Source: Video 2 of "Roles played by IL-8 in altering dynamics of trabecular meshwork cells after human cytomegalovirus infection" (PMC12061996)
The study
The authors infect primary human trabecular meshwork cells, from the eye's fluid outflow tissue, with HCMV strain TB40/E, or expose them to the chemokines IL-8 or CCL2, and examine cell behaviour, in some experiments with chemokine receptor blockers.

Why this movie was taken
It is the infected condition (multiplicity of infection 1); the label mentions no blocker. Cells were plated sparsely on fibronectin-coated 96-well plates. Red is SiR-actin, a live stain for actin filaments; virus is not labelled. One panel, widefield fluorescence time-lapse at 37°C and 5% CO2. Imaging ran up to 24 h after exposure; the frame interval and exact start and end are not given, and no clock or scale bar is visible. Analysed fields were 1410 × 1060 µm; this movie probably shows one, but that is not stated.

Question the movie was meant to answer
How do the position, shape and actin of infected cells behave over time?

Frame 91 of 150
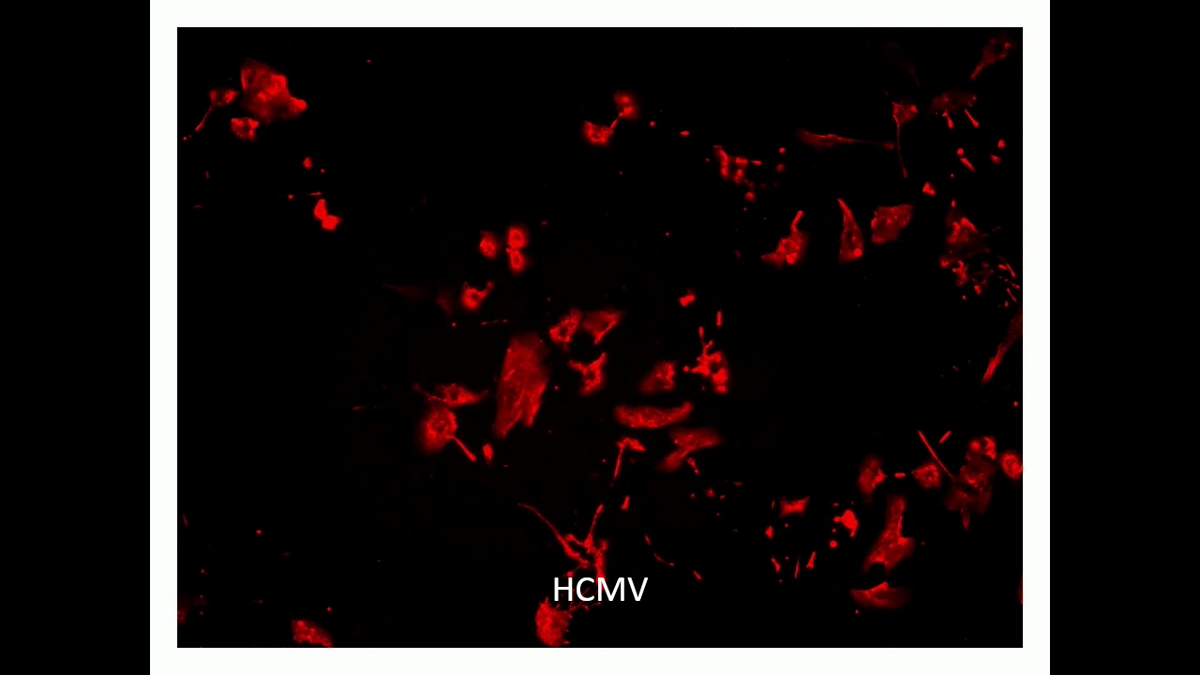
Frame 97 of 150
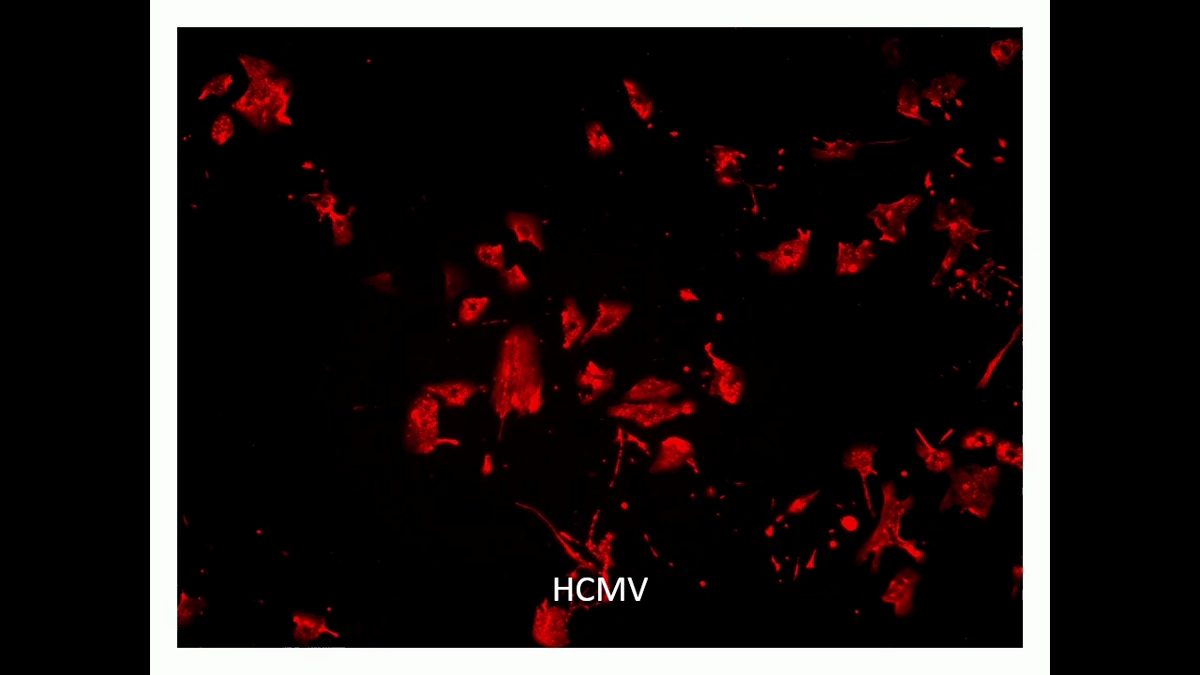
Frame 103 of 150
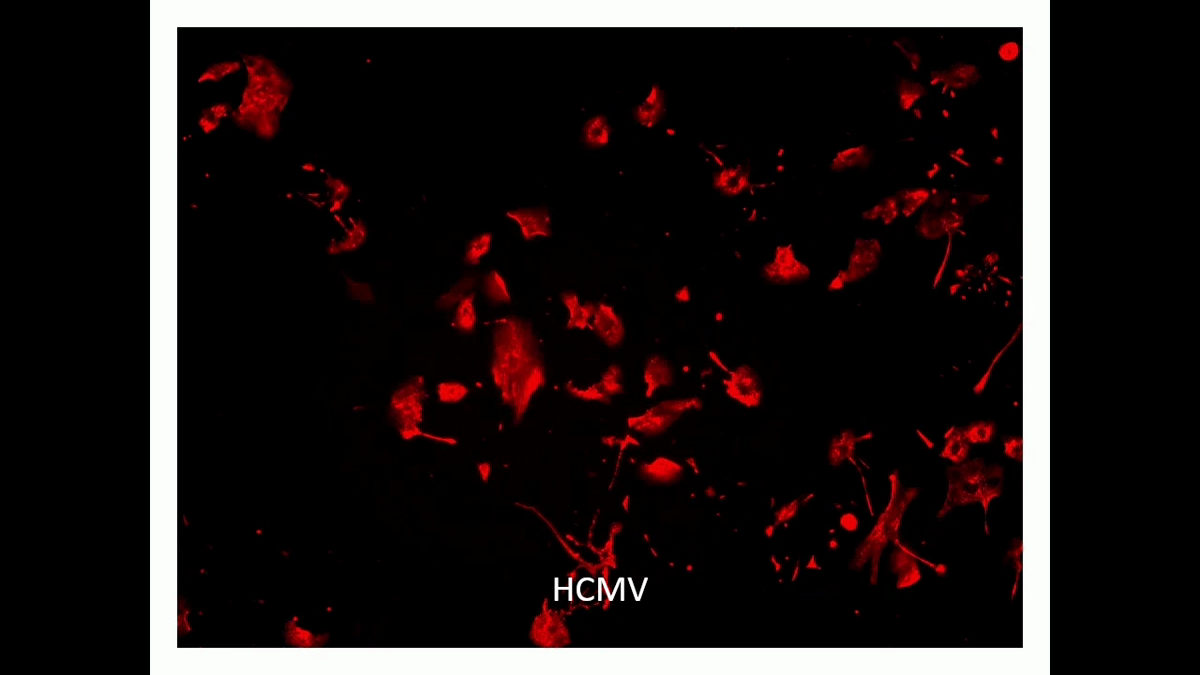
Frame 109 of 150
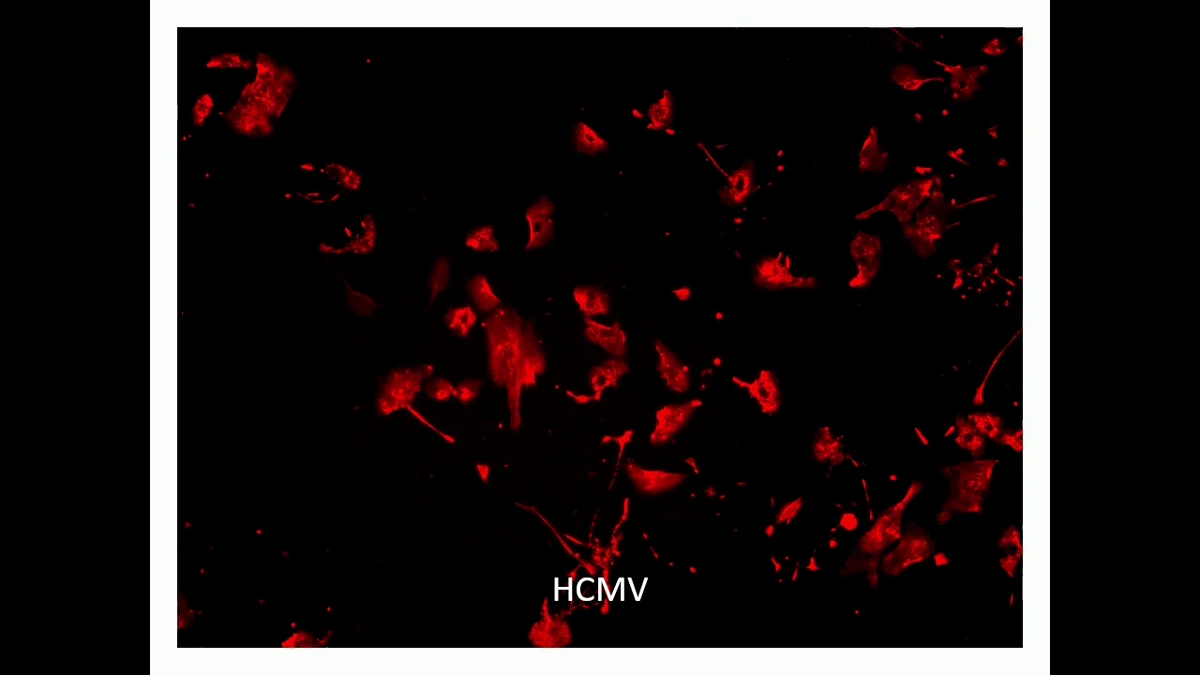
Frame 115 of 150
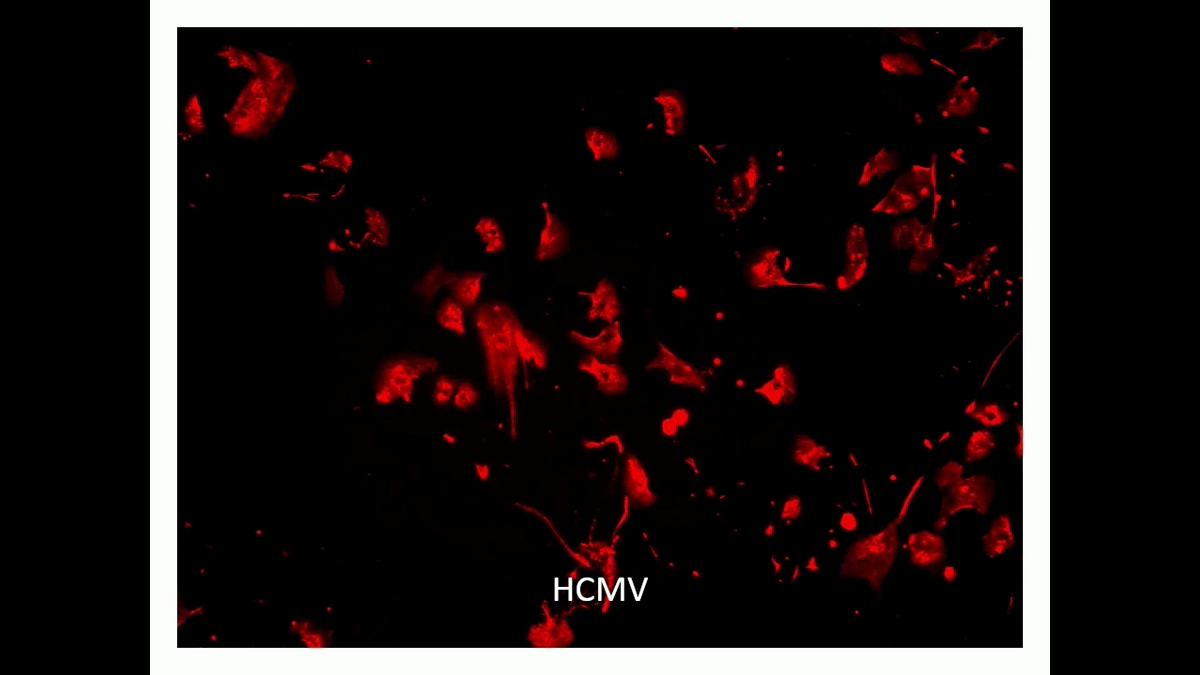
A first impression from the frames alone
A severed cell arm keeps changing shape long after losing its cell body. Seen: the arm breaks around frame 91 and its far part stays near the same place. It is a hook at frames 91-109, a V at 115-121, an L at 127, a nearly horizontal forked strand at 133-139 and a flat, thick-middled strip at 145. Most nearby shed pieces barely change. A faint dashed thread runs toward the old cell body in the middle images. Inference: an apparently anucleate fragment may keep working actomyosin and adhesions for about nine distinct images (hours, if the images are hourly), rather than being inert debris. Known: cytoplasts and keratocyte fragments without nuclei can contract or crawl. The notes treat shed pieces as passive. Passing cells tugging it, elastic relaxation along the thread, or a small cell with an unseen nucleus would also fit.

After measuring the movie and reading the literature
Torn-off cell arm keeps reshaping and shifts
One piece that broke away from an eye-drainage cell kept changing shape and shifted sideways over about nine more hours, and a similar piece was seen in an IL-8-treated culture without virus; whether either piece lacked a nucleus was not tested.

What is missing comes first: there is no nuclear, membrane or viability dye and no myosin inhibitor, so whether this piece is anucleate and self-driven is inferred. The reshaping itself is seen, in one piece over ten images.

Trabecular meshwork cells crawling on fibronectin leave fragments behind. At about 14 h one cell is stretched between a mass near the label and a thin arm with a hooked tip; an hour later the arm has parted. Images are hourly by inference from sister-movie clocks. The upper piece is then a hook, T, bent bar, V, L, fork and strip. It does not stay put: its centroid shifts about 75 um in nine hours, while debris patches drift at most 0.15 px.

Much of that shift has caveats. The largest change coincides with a passing cell touching it at 109-115, and the last step includes loss of its right end. Counting only 121-145, with cells at least 33 um away, the centroid still moves 37 um and overlap between hours is 0.34-0.59 in four of four intervals. With translation removed, this piece is the most changeable of eight split-offs detected (0.30 against 0.57-0.77), but two uninspected small objects in a wider list are as low, and thin shapes score low easily.

Recoil along the leftover thread fits poorly because the piece moves across it and forks. The parent's thick part stayed in the lower half, favouring an anucleate piece, yet its 720-1120 um2 could hide a compressed nucleus, and the lower mass is active too. I give the cytoplast reading 55% and a nucleated piece 30%.

Of three sister movies, one has a clear similar piece: under IL-8 it shortens, fans out and rounds up, although about 55 of its 70 px of travel came in the first three hours and may be recoil. One untreated lobe changes outline by eye, but its overlap (0.70) is that of ordinary debris. CCL2 gave none. Infection is thus not obviously required; rates are unknown.

The passages and Figures 5 and 6 that I read plot whole-cell speed and do not mention this; Image1-7.tif remain unopened. Dendritic cells that split into migratory cytoplasts are the nearest known case, and enucleated fibroblasts migrate; trabecular cells are known to shed small vesicles from cleaved filopodia. What remains is a modest new setting for a known behaviour.

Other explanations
1. Nucleated: a small cell, or the nucleus moved into the upper half, about 30%. For: size; small daughters after division occur in these cultures. Against: bulge moves down, not up; no round dark nuclear hole as in nearby cells, though so thin an object might not show one.
2. Moved only by the passing cell, about 8%; likely a contributor. For: gap 1 px at 109, contact at 115, lowest overlap 0.22 in that interval. Against: overlap 0.34-0.59 over 4 intervals with gap at least 33 um.
3. Elastic relaxation or passive break-up, about 3% here. For: area loss and a lost right end at 145. Against: sideways motion and new forks over 9 h. This rival is much stronger for the first 3 h of the IL-8 piece.
4. Still tethered by thin membrane, about 3%. Thread faint and static, later separate.
5. Drift, focus or splice artefact, about 1%.

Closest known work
Nearest, PMC7265309 (passages opened): over 25% of Lfc-null dendritic cells choosing between channels auto-fragment 'into migratory cytoplasts'. Same: competing protrusions split a cell and pieces stay motile. Differs: amoeboid leukocytes, confinement, gene loss. What is left as new is only the setting: trabecular meshwork cells on flat fibronectin without an applied splitting perturbation, and there the absence of a nucleus is unproven.
PMC7693753 (passages opened): SiR-actin imaging of human trabecular meshwork cells; actin-rich vesicles arise by exocytosis and by cleavage of filopodial tips. Same cell type, dye and shedding; differs in small size, with no self-reshaping piece in the passages read.
PMC12341899 (passages opened): enucleated Amoeba migrate; reviews enucleated fibroblasts and endothelial cells migrating on flat surfaces. Differs: enucleation was experimental.
Abstract openings only: PMC4552846 (cut Dictyostelium and leukocyte fragments bleb), PMC13419584 (motile anuclear neutrophils), PMC5206284 (lamellipodial fragment model); checks.

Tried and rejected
Drift or frame-repeat artefact: rejected. 'Stays near the same place': rejected. Neighbour contact as sole cause: rejected for 121-145 only. A need for infection: not supported, given the IL-8 piece, but that rests on 1 piece plus a weak Media one, and rates by condition were not measured. 'Other pieces are inert': partly wrong; a rod becomes a triangle and then a star, and a larger piece of uncertain identity goes from spindle to blob. Automated lists contain false positives: Media (892,447) and (826,134) are daughter cells, (754,228) whole cells or an attached protrusion, (276,588) attached lobes; Media (276,588) and CCL2 (365,91) score 0.33 and 0.32, so low overlap is not specific to severed pieces. Nuclear shadow test: undecidable in so thin an object. A check failed on an import.

